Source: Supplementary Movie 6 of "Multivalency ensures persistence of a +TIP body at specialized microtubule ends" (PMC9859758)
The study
The authors examine three budding yeast proteins that associate with microtubule plus-ends, Kar9, Bim1 and Bik1. They purify them from bacteria, mix them in different combinations, salt and protein concentrations, and observe how they behave in solution; they also study the same proteins in living yeast.

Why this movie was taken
It belongs to a set of time-lapse movies comparing single proteins and mixtures. This one is Kar9 alone, without Bim1 or Bik1, after dilution from high-salt to reduced-salt buffer (methods for this assay: 10 µM protein, 220 mM NaCl, chambered coverglass). There are no cells or microtubules in the sample. It is a single greyscale panel of phase contrast (transmitted light), in one plane close to the coverglass surface; no fluorescent marker is shown. The printed clock runs from 0 to 630 s; 211 frames imply about 3 s per frame. No scale bar is visible in the frames supplied.

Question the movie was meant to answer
What does Kar9 on its own look like at reduced salt, and does its form, arrangement or position change over time?

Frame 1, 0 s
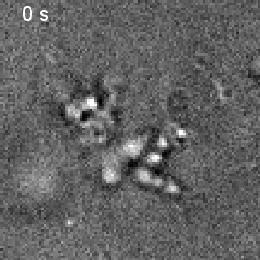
Kar9 is the adaptor that helps orient the yeast spindle: from other work, Bim1 recruits it to microtubule plus-ends, and it binds the myosin Myo2, which pulls those ends along actin cables toward the bud. It has a folded, self-associating N-terminal domain and a largely disordered C-terminal region that carries the Bim1-binding motifs. Here it has no partners, microtubules or cell, so only Kar9–Kar9 contacts, and contacts with the glass, can build anything. Diluting the salt reduces charge screening, so attractions that high salt held off can now take effect. The test is whether Kar9 then forms liquid-like droplets, which should round up, fuse and wet the surface, or solid-like aggregates, which should keep their shape.

At the first time point Kar9 has already assembled: dense material, seen by its phase contrast because it is unlabelled, lies in small granules joined into short chains and an irregular, branched cluster. The pieces touch without having merged into one smooth sphere, which favours sticky, slowly relaxing aggregates over fluid droplets. One frame cannot settle this, since small droplets caught just after contact could look similar. The diffuse patch beside the cluster is probably material out of the focal plane, perhaps still settling.

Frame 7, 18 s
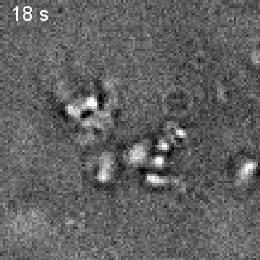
Kar9's assemblies jostle but do not flow together. Where neighbouring granules touch or nearly touch they stay distinct, and the branched cluster keeps its irregular outline. This leans toward aggregates, but 18 s is too short to decide: in companion movies of Kar9 mixed with Bim1, Bik1 or both, touching drops a few times wider take from about two to more than four minutes to round up, so droplets as small as these granules might still need tens of seconds.

The parts differ in mobility. The compact upper cluster holds its place, so it is probably stuck to the glass. The lower chain rocks and swings, its far end fading at 3 s, returning, and fading again by 18 s, probably by tilting out of focus. The two broader granules wobble and the gap between them widens, suggesting flexible or weak links driven by Brownian motion, not active movement.

Other Kar9 material is still free. The diffuse patch drifts to the edge of the field within about 9 s, where some haze lingers, supporting the idea that it lay above the plane. A separate small multi-granule assembly appears at the far edge of the field from 9 s, well clear of the attached pieces, changing position and orientation between frames as it tumbles.

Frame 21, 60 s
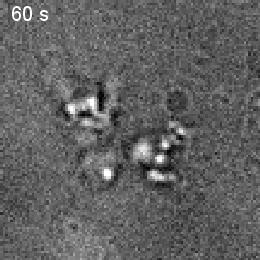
Kar9's assemblies keep their architecture for another 42 s while their loosely held parts keep moving. The upper cluster retains its branched outline and the neighbouring row of granules stays beaded, with no visible coalescence. The longer these contacts persist without relaxing, the stronger the case for solid-like or very slowly relaxing aggregates, although their molecular arrangement cannot be read from this.

The lower chain's tip returns to focus by 24 s, is sharp at 33 s, then fades again as the chain swings to a flatter orientation. The quick coming and going fits a tethered arm tilting under Brownian forces. Isolated specks that never move, presumably stuck to the glass, lose their brightness over the same interval, so the focal plane is also drifting and probably shares in the last fading. The elongated left granule becomes a compact bright spot with a hazy patch beside it. It could be rounding up, but the haze suggests that one end has tilted out of focus while the other remains in it.

The free assembly near the edge is gone by 24 s, so it did not attach here. The anchored aggregates show no clear growth.

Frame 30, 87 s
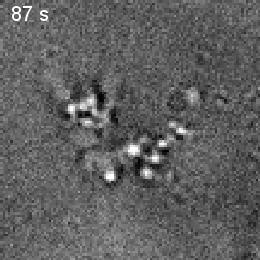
Kar9's lower assembly swings as a loosely connected body without its parts fusing. The row of granules stays fixed at its upper end, while the granules below shift sideways by progressively more, and the chain head beneath and the broad granule beside it shift the same way and furthest. This graded movement suggests a flexible branch pivoting about a surface attachment, so some pieces that look separate are probably linked out of focus.

The broad granule changes from a hazy disc to a compact, bright spot by 84–87 s, looking lopsided partway at 78 s. Movement into focus or reorientation explains this more simply than liquid rounding, though one plane cannot exclude compaction. The lower chain's tail meanwhile fades. The immobile specks on the glass are dimming too, so this may be the drifting focal plane leaving the tail behind as much as the tail tilting away. The left granule jitters back and forth, still with its haze.

The upper cluster holds its branched outline. Free Kar9 material still passes, one small piece near the chain at 84 s being gone by 87 s, and a hazy patch appears above the row at 87 s; neither has visibly attached.

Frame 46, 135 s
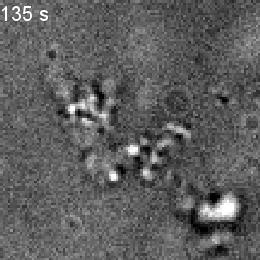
A much larger Kar9 assembly now moves into the field, showing that Kar9 also builds big, irregular aggregates that stay mobile. It reaches the edge by 117–120 s, looks like several separate granules at 126 s, and by 132–135 s shows a notched, lobed outline near the lower chain. Fainter pieces travel beside it at 126 and 135 s, so they are probably linked. Sticky clusters colliding in solution could produce such a body, but its formation is not seen, and drift, settling or flow could each have carried it in. A gap still separates it from the attached chain.

A small, hooked piece of free Kar9 comes up against the underside of the lower chain at 117 s, is blurred at 120 s and has gone by 126 s, so even an apparent touch did not lead to lasting capture.

The anchored assemblies keep their layout without visible growth. The broad granule alternates between broad and compact every few seconds from about 102 to 123 s; such reversals favour tilting over liquid rounding. The outermost granules of the row look more bar-like at 135 s. They have been losing brightness together with the immobile specks on the glass, so a drifting focal plane is the simplest cause and fusion is not established.

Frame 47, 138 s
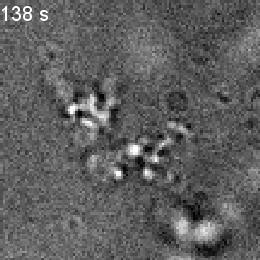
The large Kar9 assembly is still free: within 3 s it shifts sideways and away from the anchored row, without having stuck to the attached aggregates or the glass. Its bright, notched body now appears as two dimmer, hazier lobes separated by a gap. Rotation and movement out of the focal plane explain this better than breakage, because the lobes stay side by side and lose sharpness together, although one plane cannot exclude a split. A fainter piece beneath it shifts in roughly the same direction, which fits a linked fragment but also a shared flow.

The attached Kar9 barely responds to this passing body. The upper cluster keeps its branches, and the left granule's small shift is within its usual jitter. The bar at the row's outer end looks beaded again, weakening the case for fusion there and favouring a change of orientation or focus. Kar9's self-contacts thus still hold granules together without visibly merging them.

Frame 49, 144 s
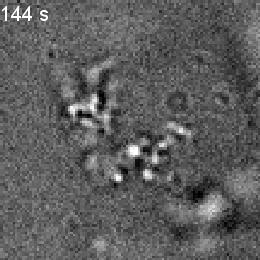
Kar9's large free assembly keeps turning over in solution rather than settling or rounding into a drop. Its two lobes give way to one compact bright lobe flanked by fainter patches at 141 s. By 144 s that lobe is elongated and hazier, and has shifted back toward the attached row, though a gap remains. The single bright lobe could suggest fusion, but the dim neighbouring patches and the later elongation fit a lumpy body rotating through focus better; partial separation of loosely linked pieces remains possible.

Above the upper cluster, a blurred, rod-like Kar9 piece emerges, faint at 141 s and clearer at 144 s. It is either a free fragment passing close by or a flexible arm of the cluster tilting toward focus; attachment would require it to stay. The cluster's right-hand branch dims and looks less continuous, so this part is probably less firmly held than the rest. The row keeps its separate granules, with no visible coalescence.

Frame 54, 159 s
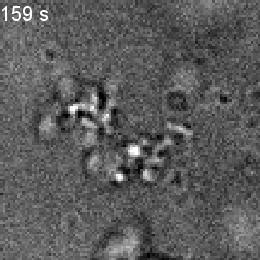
Kar9's large free assembly passes the attached row without sticking. Its lobes move away from the row by 147 s, when only haze remains nearby, and by 159 s a blurred, elongated body lies at the field's edge. Pieces change so much between frames that their identity is uncertain; this could be one tumbling assembly or several carried by the same drift. Simply coming close is evidently not enough for capture, perhaps because contacts are brief or the bodies lie at different heights.

The rod above the upper cluster is gone by 147 s, and a bright two-lobed piece now lies well above the cluster, moving further off at 150 s. It is probably the same piece, so the rod was a free fragment and not a flexible arm. The cluster's right-hand branch regains contrast, so its dimming was reversible.

In the row, the lower inner granule blurs into a short bar from 153 s while the outer beads again look smoother. The row is gradually losing sharpness as the focal plane drifts, so this is a likelier cause than fusion. A hazy patch beside the cluster at 159 s is new, but attachment cannot yet be judged. The anchored Kar9 otherwise keeps its branched layout, without clear growth.

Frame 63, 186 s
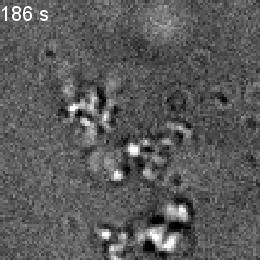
Kar9's free material forms a large, ragged assembly that comes fully into view, and it still has not become a smooth drop. After bright pieces come and go at the field's edge from 162 s, several lobes are present by 180 s. By 186 s sharp, angular lobes with gaps between them lie beside a smaller branched string of granules. This could be the earlier large body returning, so its passage past the row at 159 s may not have been its final departure, but continuity at the edge cannot be traced. Its sharpness puts it in the focal plane, at much the same height as parts of the attached row, although a gap still separates them and nothing yet shows that it has stuck.

The hazy patch beside the upper cluster is gone by 162 s, so it did not attach. The cluster keeps its branches. The row's outer bar now looks bent around a darkening centre, as the specks on the glass did when they went out of focus, so the bend need not be a real change of shape. With no visible coalescence, the solid-like or very slowly relaxing reading still holds.

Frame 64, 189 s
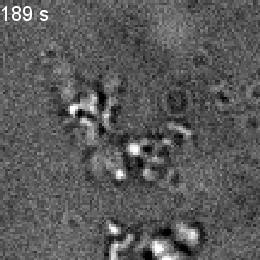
Kar9's large assembly turns as a single, mechanically connected body, the clearest sign yet that its contacts are solid-like. Within 3 s the lobes swing clockwise by roughly 20°, with the lobe nearest the attached row dropping away from it while the string of granules at the opposite end rises slightly. Spacing between that lobe and the string's tip changes by only about 1%, and the lobe's long axis turns with the body. The string noted as lying beside the large body is therefore probably linked to it, although a shared rotating flow could mimic part of this.

Such movement fits Brownian turning, possibly with drift, and shows that the assembly is not firmly fixed to the glass. Its lobes stay separate, with no visible fusion or rounding.

The attached Kar9 keeps its layout. The row's outer bar looks straighter than at 186 s, but with its contrast fading such a small change is not evidence of bending; the left granule's small shift is its usual jitter.

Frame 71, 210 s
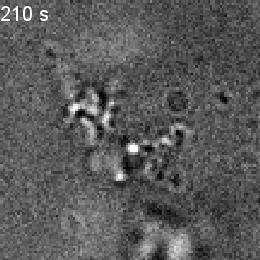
Kar9's large free assembly keeps turning as one body before leaving the plane. From 189 to 192 s it rotates about 20° further clockwise, and the distance between the string's tip and the opposite lobe hardly changes. That repeat strengthens the case that they are mechanically linked and that Kar9's contacts resist rearrangement, at least over seconds. Most of it leaves view by 195 s. Bright pieces return at 198–207 s, and by 210 s two broad, hazy lobes lie at the edge. They probably belong to the same assembly tumbling out of focus, since lost sharpness alone could make angular lobes look rounder, but continuity across the edge is lost.

Attached Kar9 holds its layout without clear growth, capture or fusion. By 210 s the row's outer end looks like a hook, but this is an arc around a dark centre where a bright granule lay before. The lower chain shows similar dark centres, and the specks on the glass had already changed in the same way, so the row's outer end and the lower chain have probably slipped below the drifting focal plane and not bent. A hazy patch moves in over the upper cluster without visibly attaching, so unattached material remains in solution.

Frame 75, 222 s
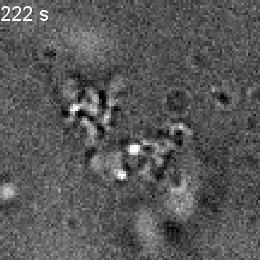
Kar9's large free assembly still tumbles near the lower attached granules without relaxing into a drop. Its two hazy lobes give way to one compact bright spot at 213 s, which alone could suggest fusion, but a broad, elongated haze follows at 216–219 s and two separate lobes by 222 s. A merged fluid drop would not readily become two again, so rotation through focus is likelier, although different pieces could be passing at the edge. One lobe now lies just below the attached granules, too blurred to show contact.

In the attached row, a granule beneath it sharpens from 213 s and by 216 s looks continuous with the row. This supports the earlier idea that apparently separate pieces are linked out of focus, though new local contact is possible. The arc at the row's outer end and the upper cluster persist without clear growth. Haze still lingers above the cluster and has not visibly attached.

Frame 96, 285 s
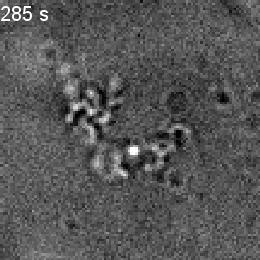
Kar9's attached aggregates outlast another minute without coalescing, while the large free assembly leaves without being captured. Its two hazy lobes move below and past the attached granules by 234 s, look like one broad patch just below the left granule at 240 s, spread into haze at 243 s and are gone by 252 s, so being close at 222 s did not lead to binding.

The left granule again shows why compactness alone is a poor sign of fluidity: still a bright spot at 276 s, it looks like a slanted rod continuous with its former haze by 285 s. That haze has been gaining contrast steadily, as expected if this part of the aggregate stands higher and the focal plane is now reaching it. The row's lowest granules look like a curved chain at 264 s, but these are outlines around dark centres, probably granules now below focus.

Above the upper cluster, a faint granule becomes clearer between about 250 and 285 s, extending its branch. Dim haze had led toward this place since the start and has strengthened gradually, so an existing arm coming into focus is likelier than Kar9 newly captured from solution. The cluster otherwise keeps its branched layout.

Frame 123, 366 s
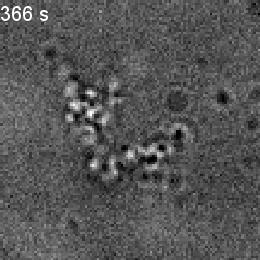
Kar9's attached aggregates hold their branched layout for another 81 s without coalescing or clearly growing. The self-contacts therefore still resist relaxation, now more than six minutes into the recording, which favours solid-like material or a very slow gel.

The upper cluster's curved strands look more like separate granules at 324 s, partly regain their continuity by 339 s and look beaded again at 366 s. The left rod turns more upright, and its neighbouring haze sharpens into a compact granule at 324 s, blurs, then sharpens again by 366 s. With a gap now between them, the earlier reading of one continuous rod looks less secure. These distant parts sharpen and blur together on top of a slow gain in contrast, so shifts of focus explain much of this, and the earlier smooth strands were probably rows of granules seen slightly out of focus. The bright granule beside the row dims and shifts slightly by 366 s but stays distinct.

The faint granule above the upper cluster remains in place, though dimmer by 366 s. This favours attachment over passing debris, but not specifically recent capture.

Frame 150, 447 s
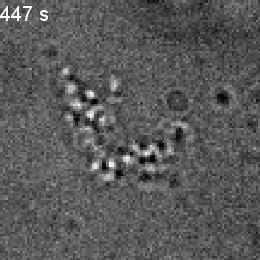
Kar9's attached aggregates keep the same branched layout for another 81 s, with no visible coalescence or clear growth. Self-contacts made without Bim1 or Bik1 thus remain stable beyond seven minutes, as expected of solid-like aggregates or a very slowly relaxing gel.

The remaining motion is local and small. The upright rod resolves into two granules by 408 s, looks joined again at 420 s, and is separate at 432 and 447 s. Such reversals fit linked granules tilting through the focal plane better than repeated fusion and fission. The bright granule beside the row is broadest at 378 s, then smaller and slightly displaced, yet stays distinct. The curved strand beneath the upper cluster fades into dim granules, probably also by tilting.

The faint granule at the cluster's upper tip stays in place and is sharp by 447 s, which strengthens the case that it is attached; better focus explains its brightening without added Kar9. No large free assembly is seen passing nearby, so there is little sign of new capture.

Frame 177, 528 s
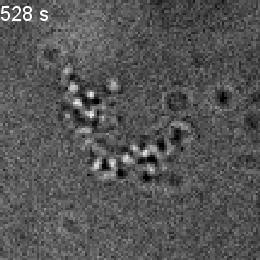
Kar9's attached aggregates again keep their architecture, so the self-contacts still show no visible relaxation almost nine minutes into the recording. The upper cluster's main granules hold their spacing and the lower row stays beaded, with no coalescence or clear growth, supporting solid-like aggregates or a very slow gel.

What varies is mostly sharpness. The cluster's upper-tip granule flickers from frame to frame, as at 462 s, but keeps its place and shows no lasting loss of contrast, strengthening the case that it is attached. The lower left granule dims by about 516–528 s, while granules elsewhere in the cluster stay bright; a small change in its height or in focus fits this better than loss of Kar9. The strand below the cluster looks like a string of granules leading toward the lower row at 462–501 s, then blurs into short bars by 528 s, so the two assemblies may be one flexible network.

Faint, broad haze beside the cluster at 486 s and above it at 528 s could be Kar9 passing out of focus, but nothing visibly attaches.

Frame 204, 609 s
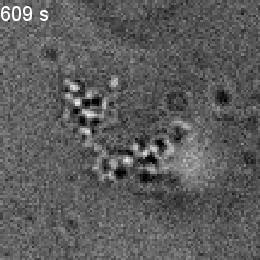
Kar9's attached aggregates keep their overall branched layout past ten minutes, with no visible coalescence, so the solid-like or very slow-gel reading still holds. The strand below the upper cluster sharpens again into a string of granules running to the lower row by 570 s and still reaches it at 609 s, supporting one connected, flexible network.

Kar9's upper-tip granule stays bright in place until about 597 s, then drops to a faint trace from 600 s, and by 609 s a bright spot lies against the next granule down. The linking arm may have folded inward or tilted out of focus, though the tip could also have detached and another granule come into focus. The left end of the row has meanwhile changed slowly from bright granules to a ring around a dark centre, as the row's outer end did earlier, so it too is probably passing out of focus as the plane creeps onward.

Free Kar9 is probably still present: a broad haze emerges below the row at about 570–582 s, brightens, and drifts beside its outer end by 609 s. Its breadth and blur suggest a large assembly well above the plane, with no evidence of contact.

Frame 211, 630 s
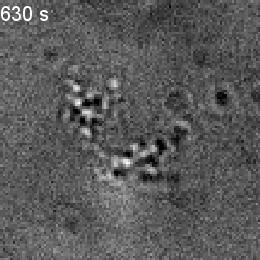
Kar9's attached aggregates end the recording at 630 s still branched and granular, with no coalescence into drops and no clear growth. Over ten and a half minutes their self-contacts hold without visible relaxation, best explained by solid-like aggregates or a very slow gel; phase contrast alone cannot exclude slow internal rearrangement.

The remaining changes fit flexing and focus shifts. At the row's inner end, the outline sharpens into a ring at 615 s and then fades, while two neighbouring granules look almost joined from 624 s; given earlier reversals, fusion is not established. The strand to the upper cluster thins but remains traceable. A faint granule returns near the cluster's empty tip site by 612 s and is faintly visible at 630 s, making detachment less likely than tilting.

The broad haze weakens beside the row's outer end, reappears beneath the row by 624 s and spreads toward its inner end. It is probably one free Kar9 assembly drifting above the plane, still uncaptured.

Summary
Without partners, Kar9 can build structures only through self-contacts, which lower salt probably strengthens by reducing charge screening. Kar9 is already assembled at 0 s as granules joined into chains and an irregular cluster, so the movie misses the formation step. Some parts stay put, apparently held on the glass. Over seconds, others swing and tilt, as expected of flexible branches under Brownian motion: between 60 and 87 s the lower assembly shifts by progressively more away from the fixed end of the row.

Slower changes in appearance mostly come from focus. Immobile specks on the glass go from bright to dark-centred within about 100–150 s. The row's outer end and the lower chain follow, while the left granules and upper tip sharpen later. The focal plane therefore moves through an aggregate whose parts lie at different heights.

Larger Kar9 assemblies also move freely. A notched, lobed body enters by 117–135 s and tumbles near the attached row. Between 186 and 192 s a ragged assembly, perhaps the same one, turns about 40° while its end-to-end spacing changes by only about 4%. Free material comes close again around 222 s but is gone by 252 s without visible capture.

Through 630 s the attached Kar9 keeps its branched overall layout and nearly the same footprint, with no established fusion, rounding or clear growth. Individual granules cannot all be matched over time, because tilting and focus shifts change their appearance.

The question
At reduced salt, Kar9 alone forms irregular, branched, granular assemblies, not smooth round drops. Their overall form persists from 0 to 630 s (compare 0, 135, 366 and 630 s), while parts flex locally and free assemblies drift and rotate (135 and 186–192 s). Lasting irregular shapes and rigid-looking rotation favour solid-like aggregates or a very slow gel over fluid droplets. Companion movies sharpen the contrast: drops of Kar9 with Bim1, Bik1 or both, and of Bik1 alone, have smooth outlines and merge or round up over about half a minute to several minutes, whereas these much smaller Kar9 granules stay distinct for over ten. A later paper on Bik1 likewise describes Kar9 alone as forming aggregates (PMC11782662).

The movie answers the question about form and movement fairly clearly, but the question of material state only partly. It shows one drifting plane and small, blurred granules, measures no internal exchange, misses the first assembly, and includes no high-salt comparison.

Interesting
1. Kar9's large assemblies pass the attached ones without sticking (135–159 and 222–252 s). Their surfaces may have few free binding sites, or they may simply pass at different heights. Confidence that no capture is visible is moderate; confidence in the cause is low. Three-dimensional imaging of two differently labelled Kar9 batches would test contact and capture.

2. Kar9's aggregates look built from similar small granules. Granules may form quickly and then stick together, but optical resolution could impose that apparent size. Confidence is low. Electron microscopy and light scattering straight after dilution would test this, as would weakening self-association with N-terminal domain mutants.

3. The upper cluster and lower row appear joined by a flexible strand (462–501 and 570–630 s), suggesting a network anchored at a few points. Confidence is low to moderate. Pulling one part with optical tweezers would show whether the other follows, and passivated glass would test the anchoring. Photobleaching labelled Kar9 would separately test internal exchange.

